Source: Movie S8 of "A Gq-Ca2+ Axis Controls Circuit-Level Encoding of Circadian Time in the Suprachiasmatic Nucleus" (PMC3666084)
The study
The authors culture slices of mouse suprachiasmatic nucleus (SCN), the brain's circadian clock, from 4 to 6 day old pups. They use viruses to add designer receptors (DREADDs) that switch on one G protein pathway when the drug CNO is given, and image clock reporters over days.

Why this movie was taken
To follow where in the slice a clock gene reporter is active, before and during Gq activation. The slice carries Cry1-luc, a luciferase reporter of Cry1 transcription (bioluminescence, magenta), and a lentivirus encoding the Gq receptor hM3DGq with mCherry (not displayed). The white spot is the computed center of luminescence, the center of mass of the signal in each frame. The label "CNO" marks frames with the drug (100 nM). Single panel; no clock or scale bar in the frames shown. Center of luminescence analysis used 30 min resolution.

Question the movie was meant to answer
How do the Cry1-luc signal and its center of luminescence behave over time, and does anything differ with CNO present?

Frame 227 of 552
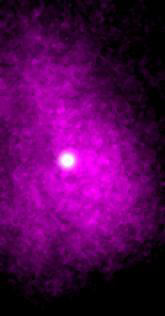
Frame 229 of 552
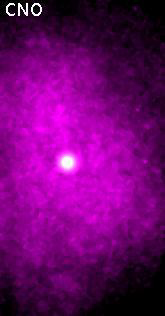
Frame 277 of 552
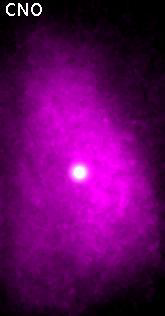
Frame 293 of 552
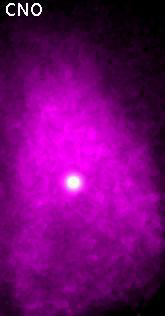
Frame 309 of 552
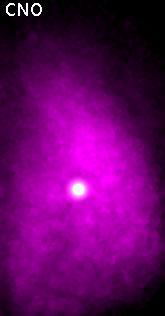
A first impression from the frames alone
A Cry1 trough is cut short at CNO onset and deep troughs do not return. Seen: the kymograph has four broad dark troughs, then a thin interrupted one at the CNO label and only faint bands afterwards. Grain falls early and rises only modestly near 287. Established: Gq raises calcium, which drives Per genes through CREB more directly than Cry1. Inference: minimum Cry1 output is raised by weaker repression or scattered phases. The switch between regimes within hours, not gradual damping, is what deserves attention. Display scaling hides absolute light.

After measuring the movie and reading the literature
Clock gene's deep daily lows end with drug
In one mouse brain-clock slice, the glow of the Cry1 gene fell to a deep low once a day four times, but after the drug that switches on Gq signalling it never did so again in six further cycles; the abrupt change in the first hours could partly come from handling the dish.

This movie lacks the controls that would show cause: there is no vehicle or receptor-free movie, no CNO at another phase, no raw counts and no resolvable cells. What follows concerns one slice.

Cry1-luc falls once a day. In 4 of 4 complete baseline cycles the fall is deep, with signal withdrawing from the lower and lateral nucleus and the center of luminescence swinging dorsomedially. A fifth fall starts on time and is interrupted at the CNO label. In 6 of 6 later cycles the trough is shallow.

Each frame is stretched to full brightness, so I used measures that survive this. The lower-flank/dorsomedial ratio reached 0.13-0.24 before, 0.54 at CNO and 0.73 or more afterwards. The baseline trend predicts at most 0.39 and 0.46 for the first two. A noise-based light estimate puts the trough at 0.22-0.33 of the peak before and 0.61-0.73 after, a ratio indifferent to a gain change at CNO. So the first reader's observation holds, and gradual damping alone is a poor explanation, although troughs were already growing shallower and four points make a weak trend.

The onset is less secure. Images follow the previous day up to frame 227, then look 4-5 h ahead within a few frames. But estimated light jumps from 18.3 to 25.0 in one 30 min frame and is then nearly flat, faster than a transcriptional reporter should respond, and the first later peak is unusually bright. Handling or missing time probably contributes. A pure skip fails, since the center is in the wrong place and the next trough comes late; a skip combined with a delay does not.

Movie S7 gives the same lasting pattern with Per2 (7 of 7 deep before, 0 of 3 after), but its label trails the change by about 9 h, so labels deserve caution.

The paper reports and plots the lasting loss: smaller Cry1 amplitude and a compressed center. It also says that Cry1 baseline falls and that effects wait until the second cycle, and its group trace agrees. A detrended single trace shows a full trough at CNO and a shallower one a day later. These speak against a general early lift. VIP likewise reduced Cry1-Luc amplitude without raising baseline.

My conclusion: a real, largely published loss of Cry1 amplitude. The truncated trough, 1 of 1, and a raised absolute minimum remain possible but confounded. Weaker repression and scattered phases, the reader's mechanisms, are untested.

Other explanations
1. Recording gap at CNO addition. For: 227-228 is the largest frame change, light steps in one frame, images land 8-11 frames ahead. Against a PURE gap: an 8-11 frame skip puts 228 at states 188-191 (CoL y about 132-147), but y is 164; it then stalls five frames; the next trough is late (282-287, expected 278) rather than early. A gap plus a phase delay is not excluded. About 25% for contributing to the truncation; <2% for lasting loss.
2. Handling, medium, temperature, focus or gain change. For: one-frame jump and brighter first peak; 1-2 px sideways shift and lower image correlation afterwards (0.52-0.64 versus 0.65-0.82). Against: vehicle group trace is undisturbed (Fig 6B); within-epoch trough/peak ratio is independent of gain. About 40% for contributing to the step; about 5% for lasting loss.
3. Gradual damping. For: ratio rises 0.13 to 0.24 before CNO. Against: 0.54 and 0.73 exceed the prediction limits 0.39 and 0.46. About 5% alone, based on only four baseline points.
4. Display scaling alone. Against: ratio and CoL need no absolute scale. About 3%.
5. Mechanism: smaller single-cell rhythms versus desynchrony. Fig 5C-E shows both for calcium after Gq; untested for Cry1.

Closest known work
PMC3666084 (source, opened): lasting Cry1-luc amplitude loss and compressed CoL, including this movie. Differs: reports lowered baseline and second-cycle onset.
PMC6358603 (opened, passages; nearest independent paper): VIP at CT10 reduced Cry1-Luc amplitude and broadened its peak with no acute induction and no baseline rise; wave disruption, measured with PER2::LUC, was immediate. Same: amplitude loss and rapid wave compression. Differs: VIP not Gq receptor, CT10 not about CT01, no trough lift.
PMC12915189 (opened, passages): VIP pulses lower PER2 in Vip-/- SCN; different reporter and direction.
Left as new: only the possible early trough lift in one slice, which is confounded.
Search hits not opened: PMC5376383, PMC9295834, PMC7617102, PMC12218236, PMC7404074.

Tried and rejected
Linear display rescale across the label: structured residuals remain. Photon-transfer slope as gain: noisy, unstable offset, not relied on. Changed noise filtering at CNO: noise correlations unchanged. Repeated frames: none; saturation about 0.5% throughout. Whole-frame display mean: not a light measure because frames are stretched. Pure time skip: fails. My first reading, that the first-hours lift was itself about as likely Gq as not, was narrowed after the single-frame test showed a one-frame jump. Literature searches found no closer paper.

